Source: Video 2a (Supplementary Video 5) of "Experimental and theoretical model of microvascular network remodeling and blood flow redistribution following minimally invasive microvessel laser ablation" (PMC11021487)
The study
The authors use a multiphoton laser to cut selected arteries and veins in the skin of living mice fitted with a dorsal skinfold window chamber. They follow blood flow and vessel diameter for up to 30 days and model the network on a computer.

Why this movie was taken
It shows ablation Region 2 on day 6, where an artery was cut but the large vein beside it was not. Mice are αSMA-DsRed/Tie2-GFP (FVB). Most of the movie is intravital brightfield, with blood in red; V and A printed on the frames mark vein and artery, and a yellow arrowhead is drawn near the end of the segment labelled A. Brown material marks ablated tissue. A branch of the ablated artery runs downward. Near the end the microscope switches to the DsRed channel (smooth muscle cells), then to GFP (TIE-2 positive endothelial cells). Single round field; no clock or scale bar is visible in the frames supplied, and playback speed is not stated.

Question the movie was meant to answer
Six days after the cut, what do the ablated artery and its downward branch look like, and is there blood flow in them and in which direction?

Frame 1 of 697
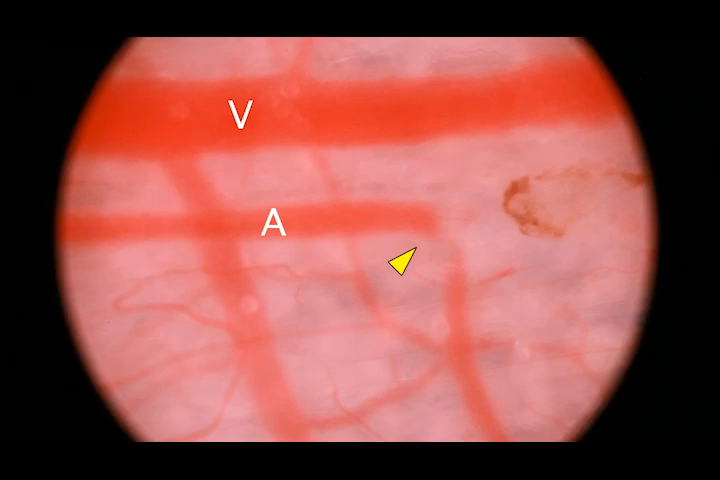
This is a paired artery and vein in living mouse skin, with haemoglobin making the blood-filled lumens stand out. Normally the artery, its wall wrapped in contractile smooth muscle that sets its diameter, delivers blood under pressure to side branches and capillaries, and the wider, low-pressure vein collects it through tributaries such as the one that joins it here and passes across the artery. Because these networks are interconnected, cutting one artery need not starve the tissue: pressure differences can redirect blood through collaterals, even backwards along a former branch.

Six days after the cut, the artery still holds a wide column of blood up to a blunt end at the arrowhead, and no lumen continues toward the brown ablation residue. The uncut vein remains broad and filled. The downward branch also contains blood, so it has not emptied or visibly regressed, but its upper end fades into a pale gap beside the stump. That gap could be a constricted or very thin connection, or a true break with the branch filled from elsewhere in the network. A single frame shows blood content, not motion, so whether either segment is perfused, and in which direction, remains open.

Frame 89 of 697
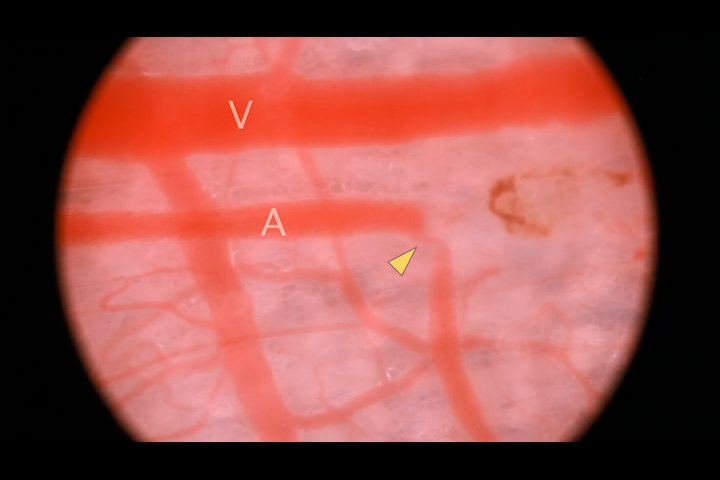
Blood now visibly runs backwards through the branch: faint streaks of uneven red-cell density travel up it toward the cut artery, then along the artery away from its stump. A branch normally carries blood out of its parent artery, so this one has reversed and become a feeder, presumably driven by collateral pressure from further down its course. The artery's original direction is not shown here.

As the focus sharpens, the route between them appears: a thin, pale, curved channel bridges the lower corner of the stump and the branch's tapered top. Because red cells approach this channel from one side and leave on the other, it is probably an open, narrow connection rather than a break. It is either the branch's original mouth, held narrow by smooth muscle contraction or scarring, or a channel remodelled since the cut; brightfield cannot separate these.

The artery, branch and vein keep their calibres. The tissue slides by about half an artery's width and settles, and the capillaries look clearer because of focus, not recruitment.

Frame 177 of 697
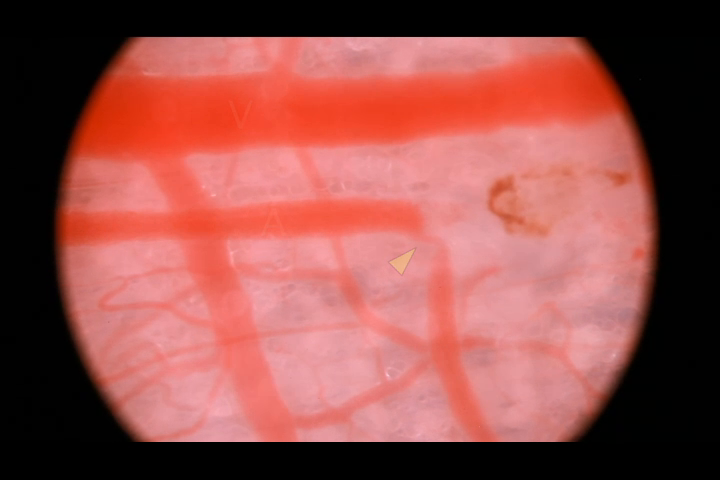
The ablated artery is being filled from its own branch. Red-cell streaks keep climbing the branch to the stump and leave along the artery without a stall or a change of direction. The branch's lumen is about three quarters as wide as the artery's, and its blood moves roughly one and a half to two times as fast. That is close to what is expected if most of the artery's flow near the stump arrives through the branch, although these speeds are only averages near the vessel centres.

The pale, curved neck keeps its place between the stump's lower corner and the branch top. Streaks inside the stump move away from that corner, as expected if blood enters there and turns along the artery.

Neither lumen visibly widens, narrows or empties, and the neighbouring vein and its tributary keep their calibres too. Steady calibre means no slow rhythmic smooth muscle contraction (vasomotion) is evident here, but the interval may be too short to catch it.

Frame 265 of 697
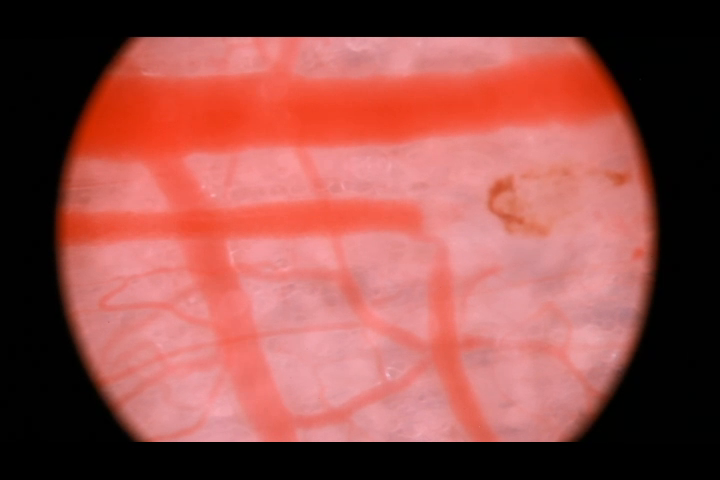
The network now separates into arterial inflow and venous drainage. Blood still climbs the branch and leaves along the artery, while a smaller vessel lower down behaves as a venule: its blood comes from the branch's far side toward the branch, and beyond the branch it runs on to the tributary. The flow enters on one side and continues on the other in the same direction, and the overlap looks darker, so this venule very probably crosses the branch at another depth rather than joining it. A second small vessel meets the branch's outline close by, and its flow cannot be followed.

The tributary itself overlaps the artery with a darker patch, as expected when light crosses two blood columns, so that crossing need not be a shunt draining the artery either.

With the arrowhead faded out, the neck can be seen unobstructed, still leaving the stump's lower corner and curving into the tapered branch top. This supports a persistent narrowing rather than a brief spasm, at least over this interval. Calibres do not visibly change.

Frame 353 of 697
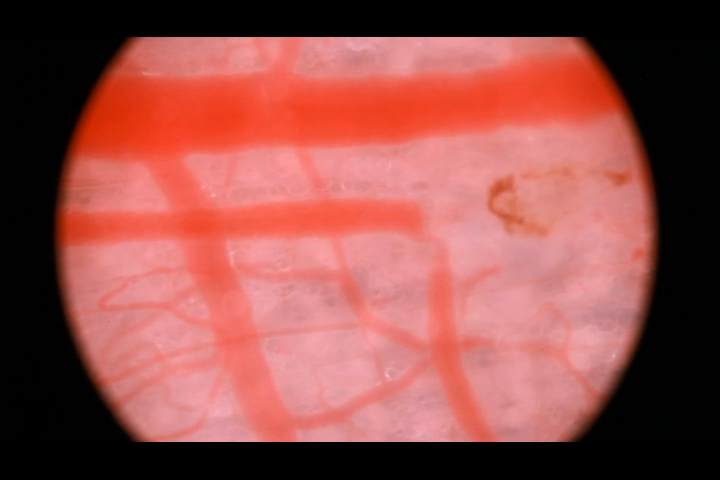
A tight neck throttles the reversed flow but does not stop it. Streaks continue to rise through the branch and run out along the artery, while the neck's blood column is only about a third as wide as the branch's. If the neck is round, blood must speed up several-fold to carry the same flow through it, which would explain why no streak can be followed inside it. Most of the pressure drop between branch and artery probably falls here.

The neck carries a faint blood tint throughout, paler than either vessel it joins. A thinner blood column absorbs less light, so this fits a narrow open lumen. It could also hold fewer red cells, since simulations find a lower tube haematocrit within stenosed microvessels (PMC4913314), but the tint cannot separate the two.

The branch widens again just beyond the neck, so the narrowing is local, which points to a change near the injury more than to tone along the whole branch. The stump, vein and tributary are unchanged.

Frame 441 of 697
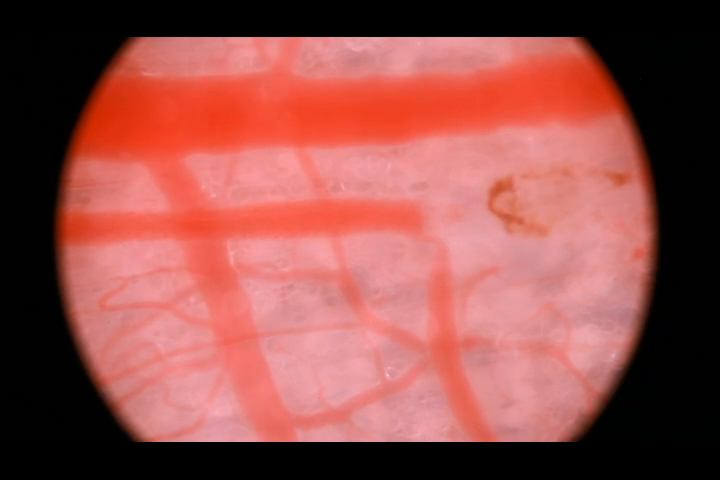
The ablated artery stays perfused from its cut end, and its flow is steady: blood still arrives from the branch and moves away from the stump, with no stall or reversal. The neighbouring vein's streaks run in the same direction as the artery's. A paired artery and vein usually carry blood opposite ways, so this suggests that the artery itself, and not only the branch, has reversed, unless the cuts also changed the vein.

The stump stays almost full width right up to its blunt end instead of tapering. In other vascular beds, resistance arteries exposed to low flow narrow progressively over weeks, because the endothelium releases fewer dilators (PMC4034663). The retained width therefore fits a segment that still carries flow and pressure, only in an unusual direction, though six days may be too early for narrowing to show.

The neck, branch, vein and tributary keep their calibres too; only slight shifts in position and sharpness occur.

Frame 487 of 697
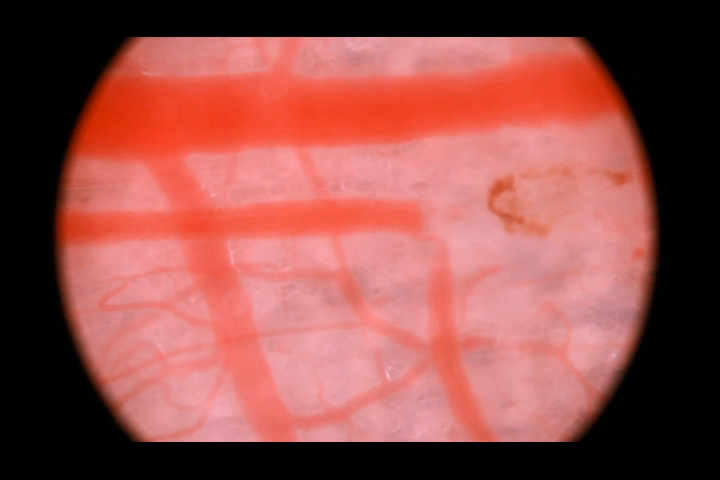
The reversed circuit holds to the end of this view: blood rises through the branch, passes the narrow neck and leaves along the artery, with calibres and blood filling unchanged.

Just past the blunt end, the tissue holds a faint, blurred reddish patch but no continuous lumen leading to the ablation residue. The patch may be red cells left from bleeding at the cut, or small vessels out of focus; brightfield cannot tell which. Either way, the artery has no visible reconnection along its old path on day 6, so the neck is the only inlet visible at the stump. A network detour, rather than regrowth across the cut, is what keeps this segment perfused.

A thin vessel meets the artery's edge on its vein side, and another leaves the opposite edge almost in line with it, so they are probably one vessel crossing the artery.

Brightfield follows blood rather than the vessel wall, so a bloodless remnant of the artery could still cross the gap unseen.

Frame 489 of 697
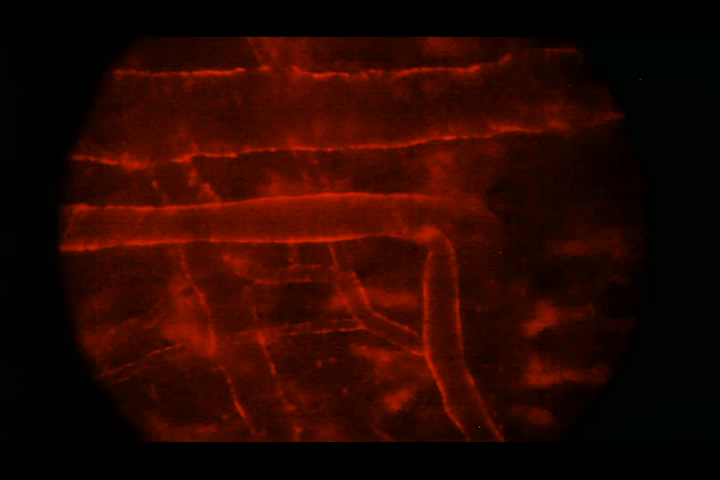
The artery's smooth muscle coat outlives its blood column. The αSMA-DsRed reporter, now imaged instead of blood, marks a nearly continuous sleeve along the artery that runs past the blunt blood end and fades near the ablation residue. That supports the bloodless remnant I raised as a possibility: the lumen there is probably closed or plugged, though fluorescence in the sleeve does not prove its cells can still contract.

The coat turns from the stump into the branch, with a bright knot at the corner where the blood-filled neck was narrow. This strongly favours a real arterial connection, and locally dense or contracted muscle probably helps hold it tight; αSMA-positive scar cells could also contribute.

The vein and its tributary show thinner or patchier wall signal, while the artery's edges run unbroken past the tributary, supporting a crossing. One small, muscle-coated vessel joins the branch's side, so it is probably a side arteriole, unlike the venule that crosses nearby. This channel shows walls, so flow is no longer visible.

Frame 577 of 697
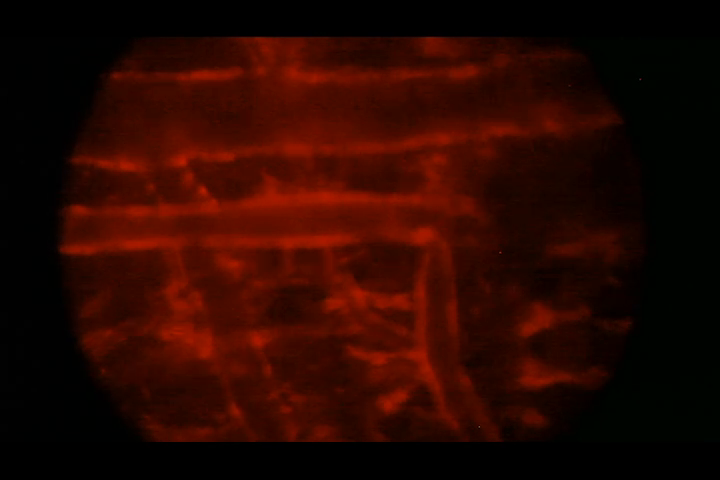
The smooth muscle coat of the artery and its branch does not visibly change. Wall edges hold their spacing, so there is no vasomotion here, and the later broadening comes from the focus moving to another depth, not from dilation or loss of αSMA.

Short, streaky αSMA-positive bands lie beside the branch and in the tissue beyond the stump. They were there from the start of this channel and stay as bright, or brighten slightly beside the branch, while the vessel walls blur, so they probably lie at another depth. They have no paired edges like a vessel's and lie on both sides of the branch, so they are probably another muscle layer, perhaps the arrector pili of hair follicles. Wound myofibroblasts are less favoured, because the bands are not concentrated at the cut, and similar bands spread across the whole field in another cut region of this study. The knot at the corner stays distinct at both depths, as expected if the tissue there is thick.

Before the shift, a thin αSMA-positive line links the artery's lower edge to the small vessel that joins the branch's side. If it is a patent vessel, it could bypass the neck, but overlap remains possible.

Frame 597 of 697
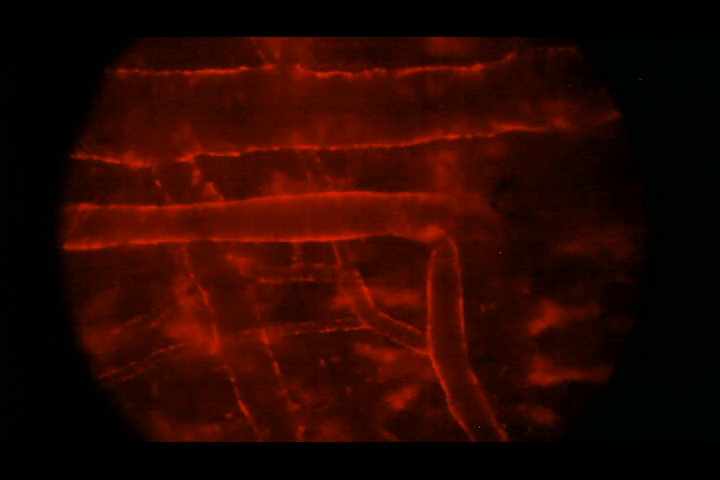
The smooth muscle coat itself is unchanged; the focus returns to the vessels' depth and shows how the small arterioles are wired. The vessel meeting the branch's side now has crisp, paired αSMA-positive walls that merge with the branch's wall, so it is very probably a true side arteriole. It gives off a thinner muscle-coated vessel that runs across the tributary and beyond. Its upper end still meets the thin line from the artery's lower edge, but a faint pair of walls lies almost in line on the artery's vein side. The thin vessel therefore probably passes across the artery, and a small arterial loop around the neck is the weaker reading.

The streaky bands beside the branch dim as the vessels sharpen, supporting a different depth, while those beyond the stump hardly change.

The branch's walls converge into a dome beneath the knot, matching the narrow neck. Past the corner, the αSMA signal stays diffuse without paired walls, so my earlier reading of an intact, bloodless sleeve there is weakened; disrupted muscle or scar cells fit as well.

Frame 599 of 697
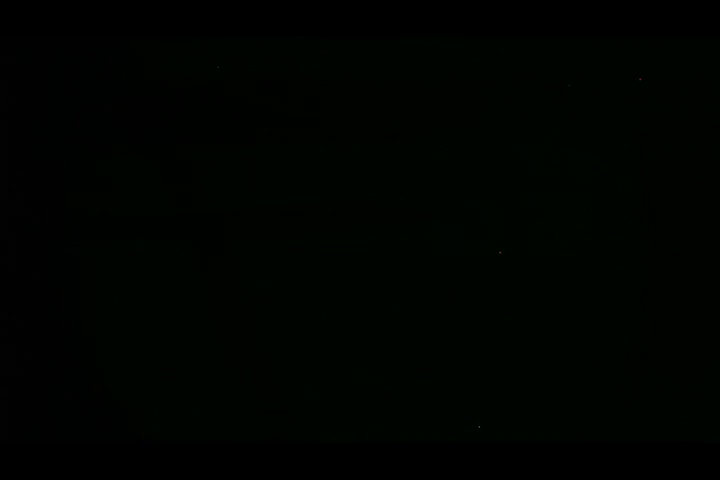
The microscope now switches to the endothelial Tie2-GFP channel, so the loss of the smooth muscle signal is a change of channel and the vessels have not changed. This first frame is almost black, probably caught before exposure settles, and it shows no distinct endothelial lining. That cannot be read as endothelial loss, since even the uncut vein shows none.

What faint signal exists is reversed: the vein, the tributary and the artery behind its cut end appear as dark bands against dim tissue. Haemoglobin absorbs strongly at GFP wavelengths, so blood in these lumens probably blocks weak tissue fluorescence, in keeping with vessels that are still blood-filled. The artery's shadow fades toward the stump, and the tissue around and beyond its end looks marginally brighter. That could be autofluorescent ablation residue or endothelial GFP in healing tissue, but the signal is too weak and blocky to choose. The branch and its neck cannot be judged here, and the reversed flow seen in brightfield cannot be followed.

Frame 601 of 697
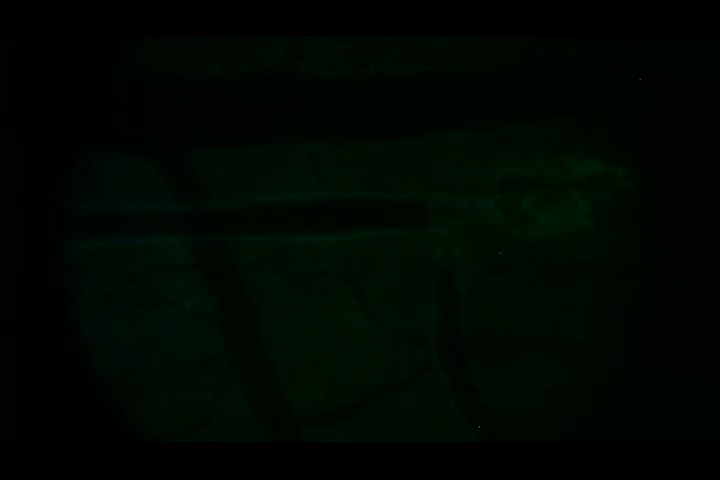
The ablated artery and branch hold blood up to the same limits as in brightfield. With the exposure settled, haemoglobin leaves dark lumens between bright wall lines, and the column stays dark right to the blunt end, so its earlier fading toward the stump came from the poor first frame. The wall lines fit Tie2-GFP endothelium, but most smaller vessels lack them, so wall autofluorescence, such as from elastin, may contribute.

Past the blunt end, the artery's upper wall line continues toward the residue without a dark lumen, again favouring a bloodless wall remnant. The branch's walls converge at the corner, matching the neck. The thin link from the artery's lower edge to the branch's side vessel is also dark along most of its length, so it probably holds blood; a dark vessel on the artery's vein side lies almost in line with it, which again favours a vessel crossing the artery.

At the cut, signal is brightest in ragged clumps, not tubes or sprouts. Autofluorescent residue is likelier than regrowing endothelium, though Tie2-positive macrophages could contribute. Moving blood cannot be followed in this channel.

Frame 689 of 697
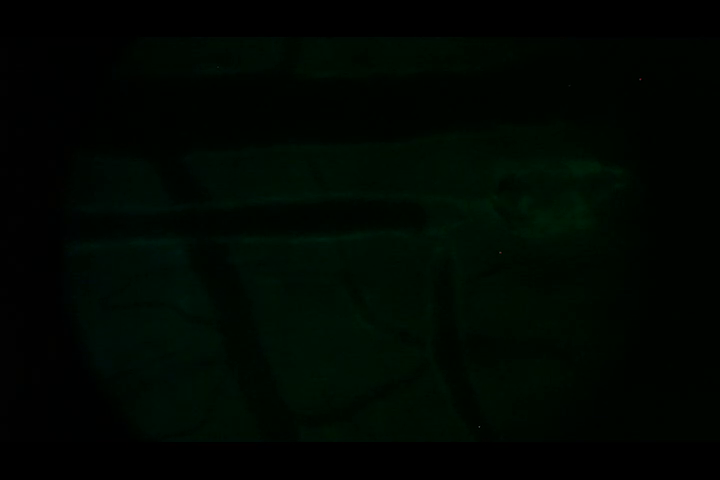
The ablated artery keeps its blood column and calibre, and sharper focus suggests how its bloodless end is closed. Past a crisp, rounded blood front, both wall lines continue and converge toward the residue like a funnel without a dark lumen. This fits a collapsed or scarred segment plugged by organised clot, though trapped plasma would look similar. The plug would explain why blood entering from the branch can only turn back along the artery.

The branch stays filled between paired wall lines, but no dark channel crosses the corner to the stump. Since red cells streamed toward and away from this corner in brightfield, a closed neck is unlikely; its very thin blood column is probably masked by wall signal around it.

The fine dark vessel on the vein side of the artery still lines up with the thin link below, so the link probably crosses the artery and is not a loop around the neck. Its lower part now shows a wall line, so small vessels do not all lack them, which favours endothelial GFP somewhat.

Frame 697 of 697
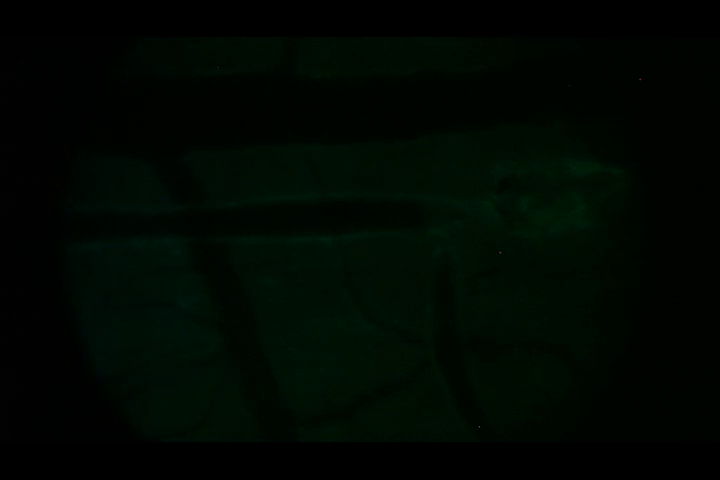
The ablated artery and its branch end the movie in the same state: calibres and blood columns do not change, and a small shift of focus accounts for the new detail. At the corner, the artery's lower wall line now bends toward the branch, whose own walls close in above its tapered blood column. The wall of the junction therefore probably survives. No dark lumen crosses it here, but the blood that streamed through the circuit in brightfield makes a very narrow, open neck far likelier than a plugged one. The funnel beyond the stump blurs with focus and has not reopened.

A dark vessel leaving the tributary reaches the branch and lines up with another on its far side, and the branch looks darker between them. This is the venule whose blood ran across the branch to the tributary, beside the separate muscle-coated side arteriole.

By day 6 the artery has not visibly reconnected through the cut. Its branch keeps it perfused instead, carrying collateral blood backwards through the neck and away from the stump.

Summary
Skin arteries deliver blood under pressure through muscle-wrapped walls, and wide, thin-walled veins collect it. Because the network is interconnected, a cut artery can be fed backwards through its own branch. The movie records a steady state on day 6; without a clock I give frames.

In brightfield (frames 1–487), the artery held a full-width blood column to a blunt end short of the ablation residue. Red-cell streaks rose through the branch to the stump and ran along the artery away from it, with no stall or change of direction. A pale, curved neck, about a third of the branch's width, joined them (from frame 89). A venule crossed the branch and drained to the tributary. Calibres stayed constant.

In the αSMA-DsRed channel (489–597), muscle turned from stump into branch through a bright knot, and a side arteriole joined the branch. Muscle signal beyond the blood front was diffuse. In the Tie2-GFP channel (599–697), blood appeared dark and wall lines funnelled past the blood front. Changes within each channel came from focus and tissue motion.

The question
The movie answers it well. The artery ends bluntly without visible reconnection through the cut (265, 689), while its downward branch remains open, blood-filled and muscle-coated (265, 489), with a pronounced constriction where it joins the artery.

Both carry flow. The branch flows backwards, toward the stump, and the artery flows away from it (1–487). Branch blood moves about one and a half to two times faster than artery blood, close to what their calibres predict if the branch supplies most of the artery's flow. Flow inside the neck is too fine to follow, and GFP shows no dark lumen there (689, 697), but flow on both sides makes it very probably open.

The movie does not show flow before the cut. Reversal in the branch follows from its role as an outgoing branch. Reversal in the artery is less direct: it runs the same way as the vein, and pairs usually run opposite ways. The collaterals that drive it lie outside the field, and absolute speed is unknown.

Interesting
1. The αSMA-positive knot coincides with the narrow neck (265, 489). Contracted muscle or scar cells may throttle the reversed flow. I am confident of the coincidence, not the cause. The day-23 movie of this region shows a wider connection, so the narrowing was not permanent. A topical vasodilator on day 6 should widen a contracted neck but not a scarred one.

2. The stump keeps its full width although it is fed from the wrong end (353–441). Reversed flow may supply enough shear and pressure to prevent narrowing. I am sure of the flow, unsure that it maintains the width. Cutting the branch and following the artery's diameter for two weeks would test this.

3. Wall lines continue beyond the blood front and converge on the residue (689, 697). This may be a plugged or collapsed remnant that could guide regrowth or later regress. I am moderately sure that some wall survives. Deep optical sectioning, fibrin and CD31 staining, and imaging the same site to day 30 would test this.

